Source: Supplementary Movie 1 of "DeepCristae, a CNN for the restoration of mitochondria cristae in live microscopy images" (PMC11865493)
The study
The authors train a neural network, DeepCristae, on 2D STED images degraded by added blur and noise, and apply it to live images of mitochondria from several kinds of microscope. Cristae are the folds of the mitochondrial inner membrane.

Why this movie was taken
It tests the network on 3D time series from a spinning-disk confocal with a Live-SR super-resolution module (printed label "Spinning-disk LiveSR"). The cells are live human RPE1 cells; no other treatment is stated. Orange is PKMITO-Orange (label "PKMO"), a mitochondrial dye used to show cristae. The related figure shows maximum projections, with 14 planes per stack and 5.6 s between stacks, as raw and DeepCristae-processed images. The film is an edited animation: it opens on a wide field and ends on a magnified region, so changes in view or brightness may come from editing. Exact panel layout, playback timing and scale are not stated; no clock or scale bar is visible in the first and last frames.

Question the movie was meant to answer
What can be seen of the mitochondria and their internal structure over time, and how do raw and processed images compare?

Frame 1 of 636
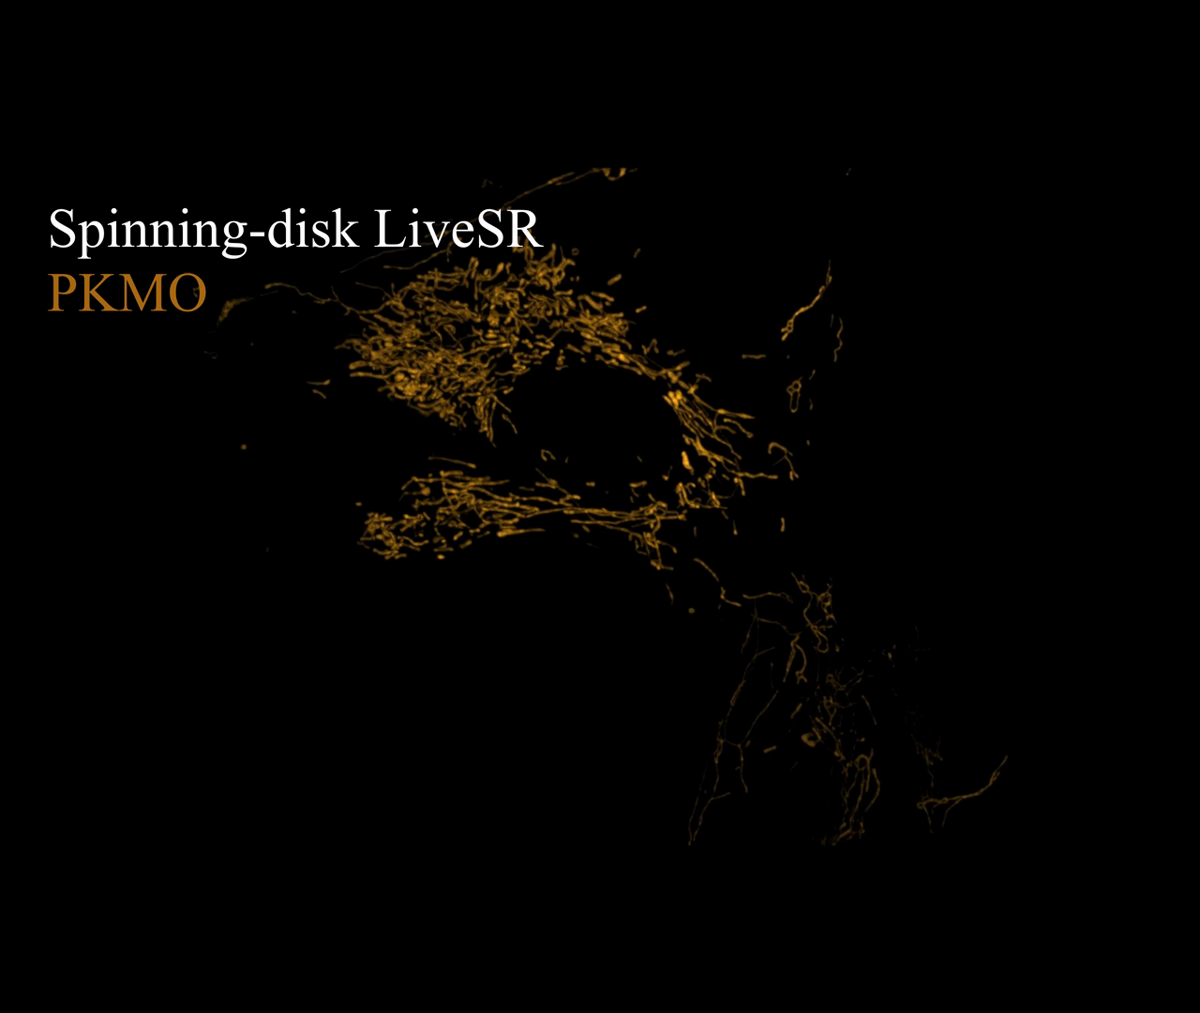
An RPE1 cell keeps its mitochondria as a population of tubules that microtubule motors position and that fusion and fission continually remodel. Each tubule's inner membrane folds into cristae, which hold the respiratory chain and ATP synthase, so cristae density and arrangement bear on how much ATP a mitochondrion can make. PKMO labels that inner membrane; cationic dyes of this type are known to accumulate with membrane potential, so the labelled tubules are probably energised. The experiment asks how much of this internal folding can be followed in living cells, in 3D and over time, before and after DeepCristae processing.

At the start, mitochondria crowd around an unlabelled oval that is almost certainly the nucleus, densest on one side of it, while sparse, long, thin tubules reach into outlying cytoplasm. Some of the distant ones may belong to a neighbouring cell, since no plasma membrane is marked. The network is mixed rather than collapsed: parallel filaments, probably following microtubules, lie among short rods, branched tubules and a few loops, with no wholesale fragmentation or swelling. Crossings in dense areas may be overlaps if this is a projection. Cristae are not distinguishable at this magnification, and one frame cannot show motion, fusion or fission.

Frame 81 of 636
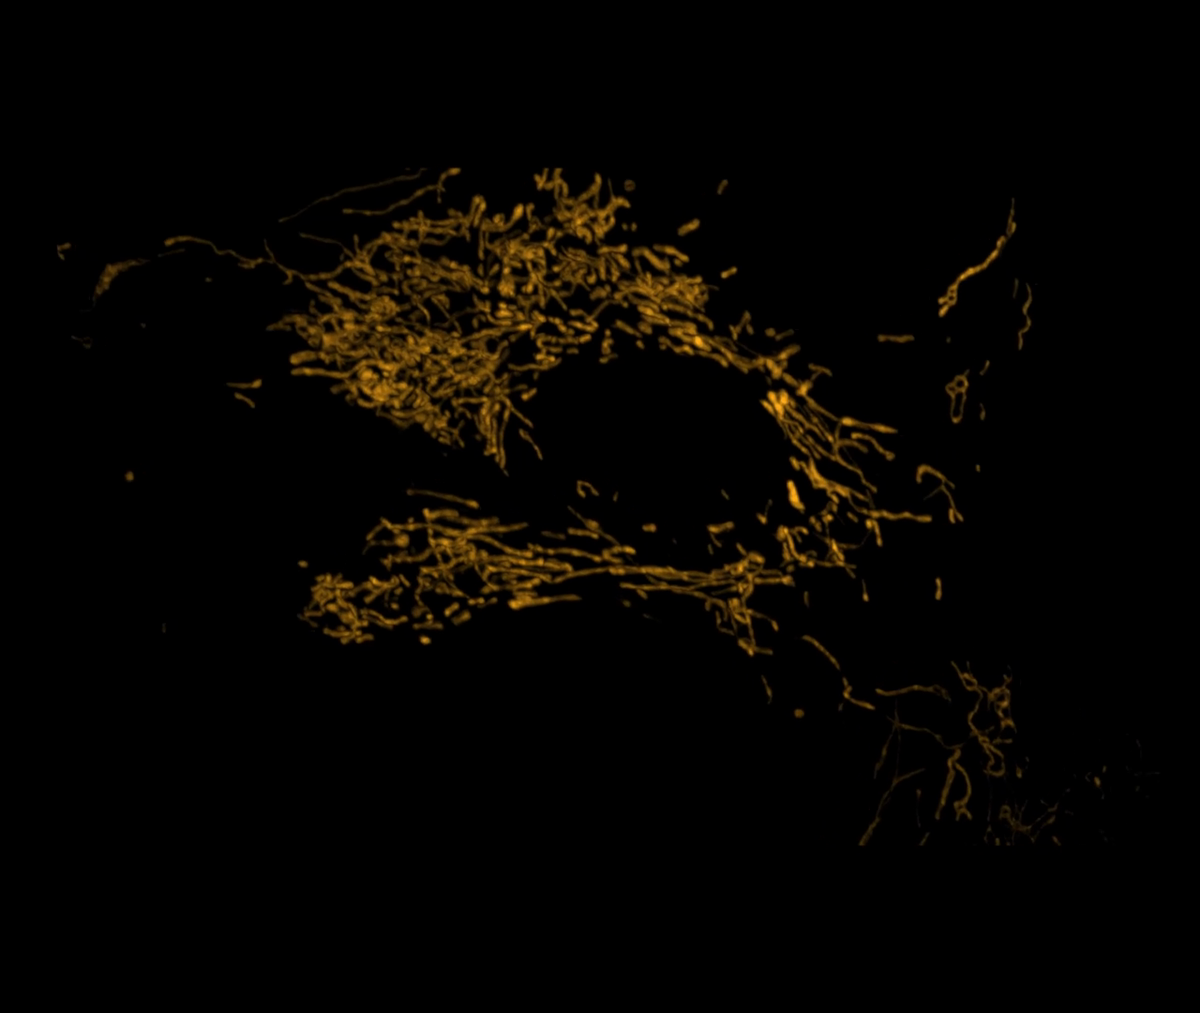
The mitochondrial network does not visibly remodel over this interval. The same rods, hooked tubules and small closed loop out in the cytoplasm keep their shapes and relative positions, and the apparent spreading is uniform magnification of the view. Either the film is holding one time point or any movement is too small to see, so this stillness says nothing about how often RPE1 mitochondria move, fuse or divide.

The closer view does separate two arrangements. On the crowded side of the nucleus, short, bent mitochondria lie in many directions. Along the opposite flank, long tubules run side by side, which strengthens the idea that they follow microtubule bundles. A few mitochondria against the nucleus are stouter and brighter in PKMO, perhaps because they hold more inner membrane or higher potential, or because several tubules are stacked. Individual cristae remain unresolved.

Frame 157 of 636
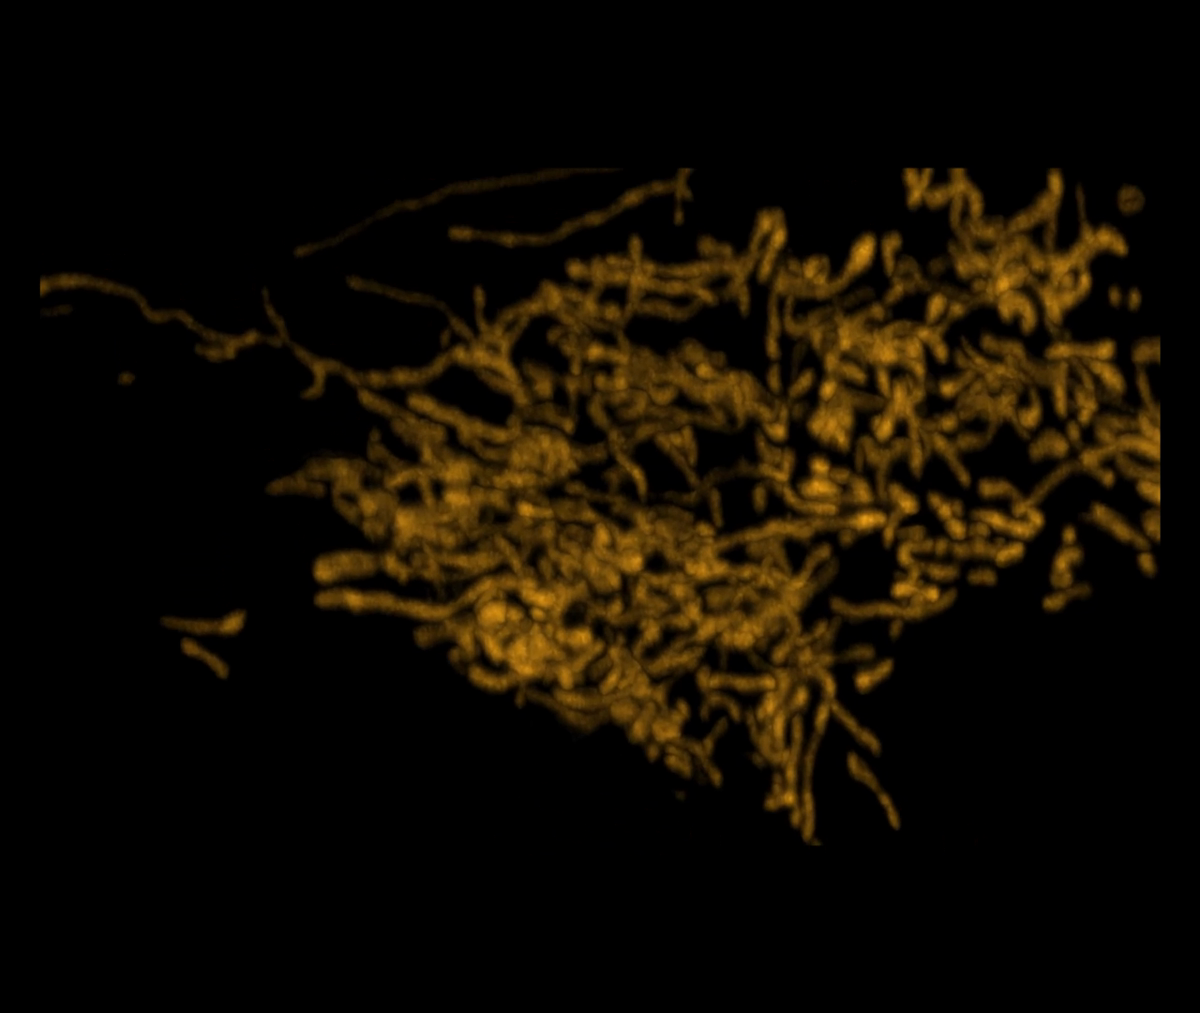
The mitochondria still show no detectable remodelling: the isolated pair outside the crowd, the fan of tubules beside the nucleus and the branched outgoing tubule keep their shapes as the view magnifies. This remains a look at architecture rather than dynamics.

The crowded side, which I described as mostly short, bent mitochondria, is more mixed than that. Separate short rods gather nearer the nucleus, while longer tubules weave through the tangle. One reaches far into the cytoplasm with short side branches, which in other cells can arise when a tip fuses with another tubule's flank or motors pull out a new tip. The crowding could reflect dynein carrying mitochondria toward a nearby centrosome, but neither is labelled. A rounded, PKMO-bright cluster at the edge could be curled or swollen mitochondria, though tubules overlapping in depth are the simpler explanation. PKMO signal is uneven within some tubules, but cristae cannot yet be identified with confidence.

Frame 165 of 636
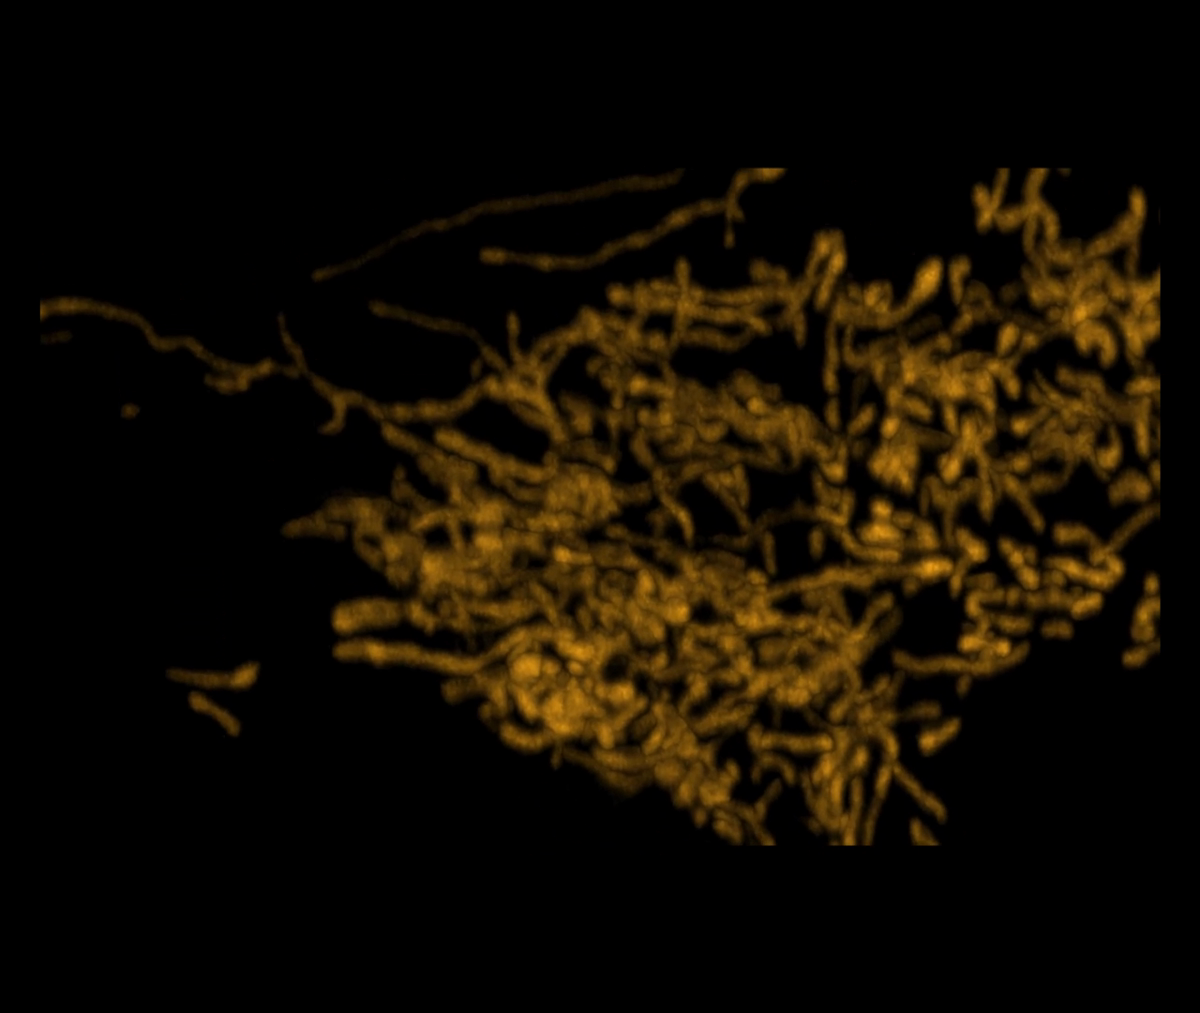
The mitochondria keep the same architecture through this interval. The isolated pair, the branched outgoing tubule and the short rods near the nucleus hold their shapes and relative positions while the view enlarges uniformly. No tubule visibly divides, fuses or travels, so this still gives no measure of the cell's mitochondrial dynamics.

Among the short mitochondria near the nucleus, some have a knobbly outline, with PKMO-rich swellings separated by narrower or dimmer stretches. These could be local accumulations of cristae within one organelle, constrictions along it, or separate rods lying end to end. In other cells, ER and the GTPase Drp1 constrict mitochondria before fission, but neither is labelled here, and a constriction that does not change is not evidence of division. The swellings are too coarse to count as individual cristae.

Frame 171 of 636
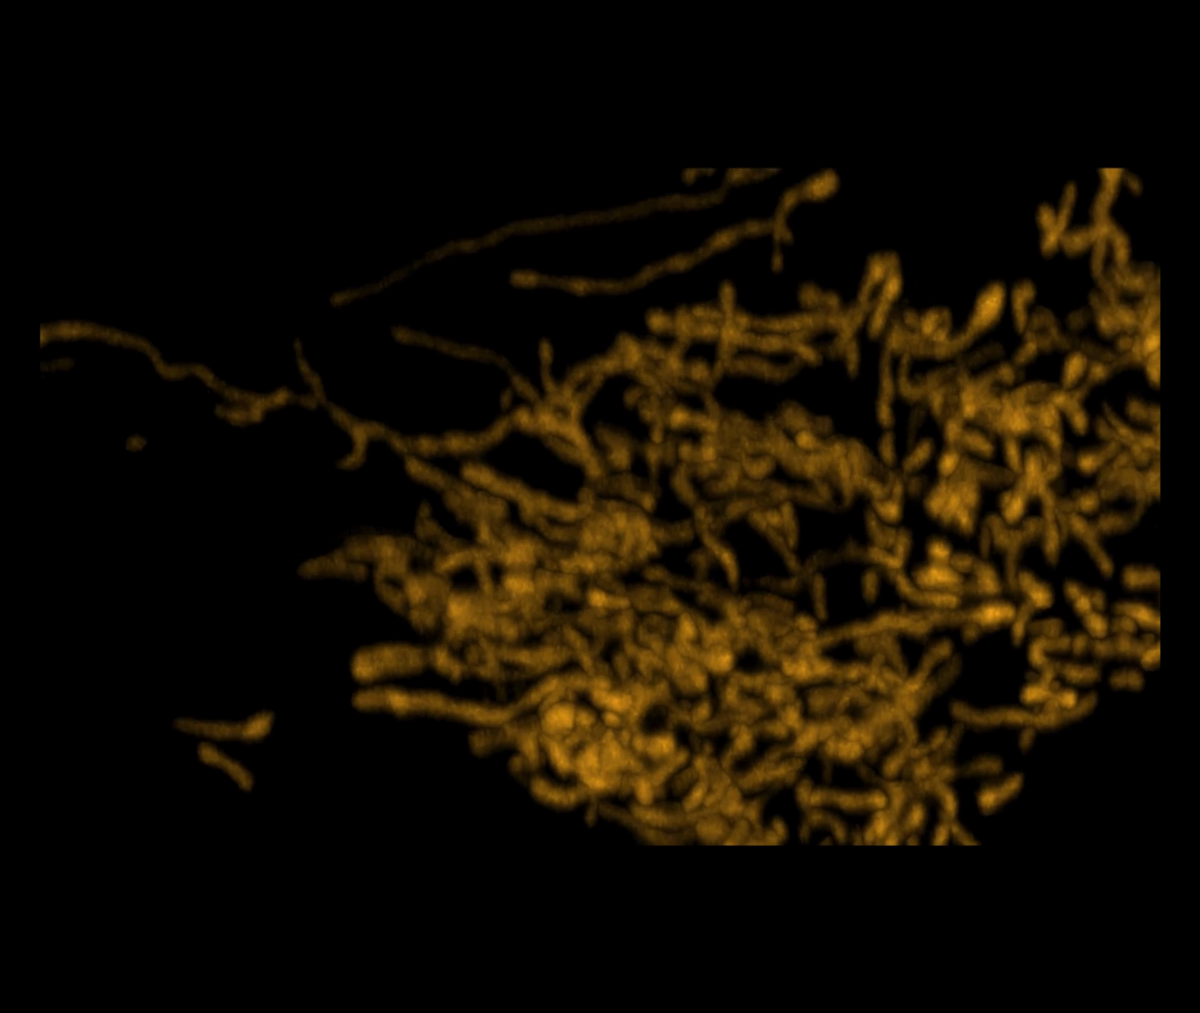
The mitochondria again show no visible remodelling. The isolated pair, the branched outgoing tubule and the end-to-end rods keep their shapes and relative positions as the view enlarges evenly. The knobbly rods neither split nor join, so their narrow stretches still cannot be read as fission in progress.

Some tubules in the crowded region end in a broad, PKMO-rich bulb, while the long outlying tubules are thinner and dimmer. A bulb could hold extra inner membrane or be a locally swollen tip, but a tubule bending through the depth of the cell would look similar if this is a projection. The dimmer tubules probably put less labelled membrane in the light path, so their dimness alone does not imply lower membrane potential. Individual cristae remain unresolved.

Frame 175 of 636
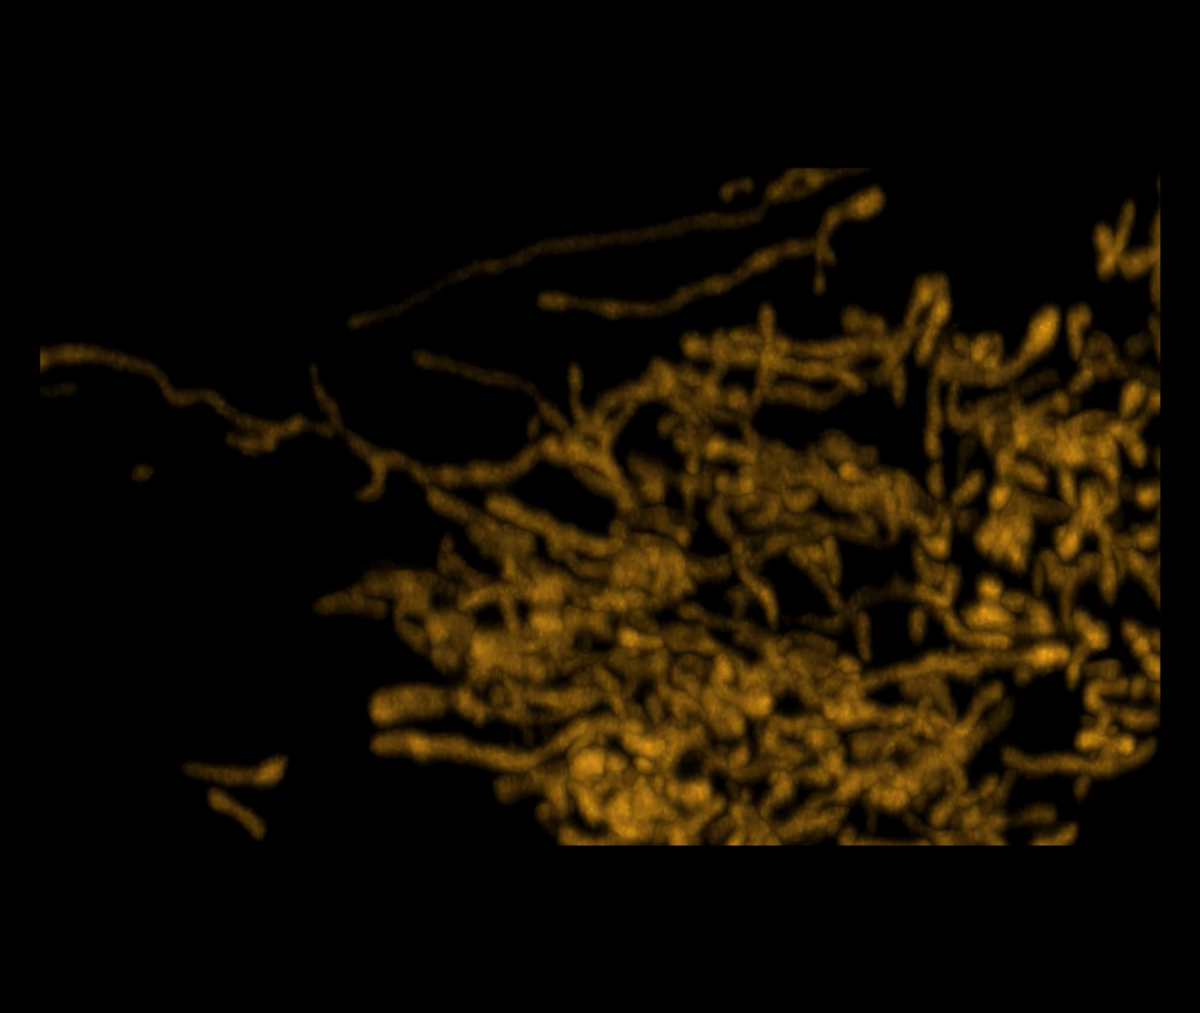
The mitochondria still do not visibly remodel: the small isolated PKMO spot, the outlying tubules and the crowded rods all hold their shapes and relative spacing as the view enlarges evenly. The isolated spot is probably a very short mitochondrion or a tubule seen end-on. It does not drift relative to its neighbours, so nothing here shows it being carried by motors or left behind by a fission event.

At the margin of the crowd, one mitochondrion looks like a narrow hairpin, two parallel PKMO-labelled limbs meeting at a rounded end. It could be a single tubule folded back on itself or two tubules lying side by side and touching. Mitochondria in other cells can fuse at such contacts, but contact alone does not show that their membranes or contents are shared. Dark lines inside the tangle probably mark gaps between stacked tubules rather than spaces between cristae.

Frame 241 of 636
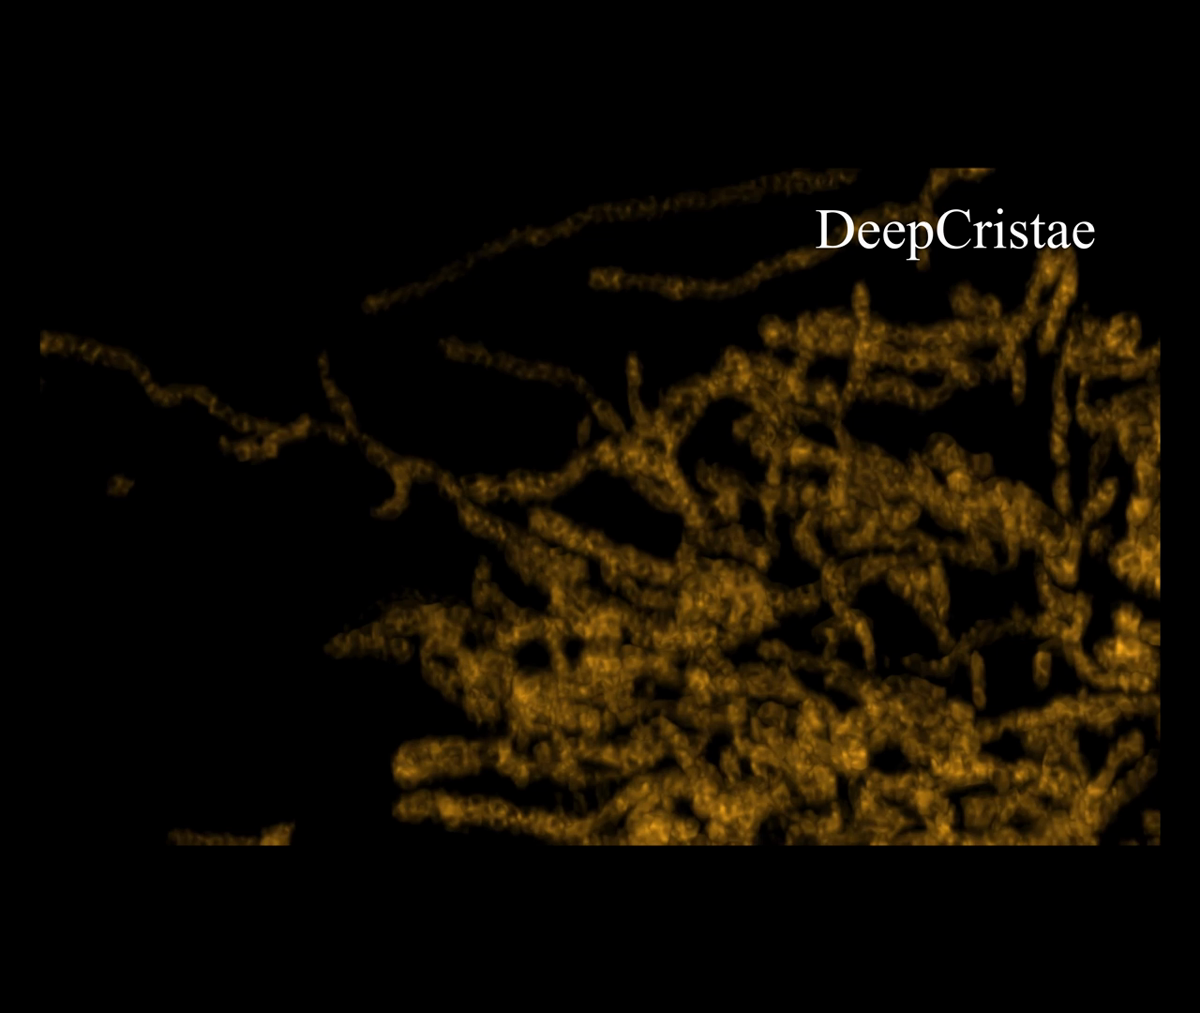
The mitochondria themselves do not visibly remodel. The hairpin, the branched outgoing tubule and the small isolated spot keep their shapes and relative positions, so the abrupt change in their interiors comes from the switch to DeepCristae processing, not from the inner membrane reorganising.

Tubules that looked almost evenly filled with PKMO now contain closely spaced bright patches and dim gaps, along long outlying tubules as well as short rods. This is what cristae stacked along a tubule, separated by matrix, would produce, and it suggests that folded membrane runs the length of most mitochondria. Single patches may still be groups of cristae, or noise the network has sharpened. The pattern is easiest to trust in isolated tubules. In the tangle, its mesh-like texture probably mixes cristae from mitochondria lying over one another. The faintest tubule, crossing a gap in the crowd, looks beaded, but its weak signal makes that poor evidence of fragmentation.

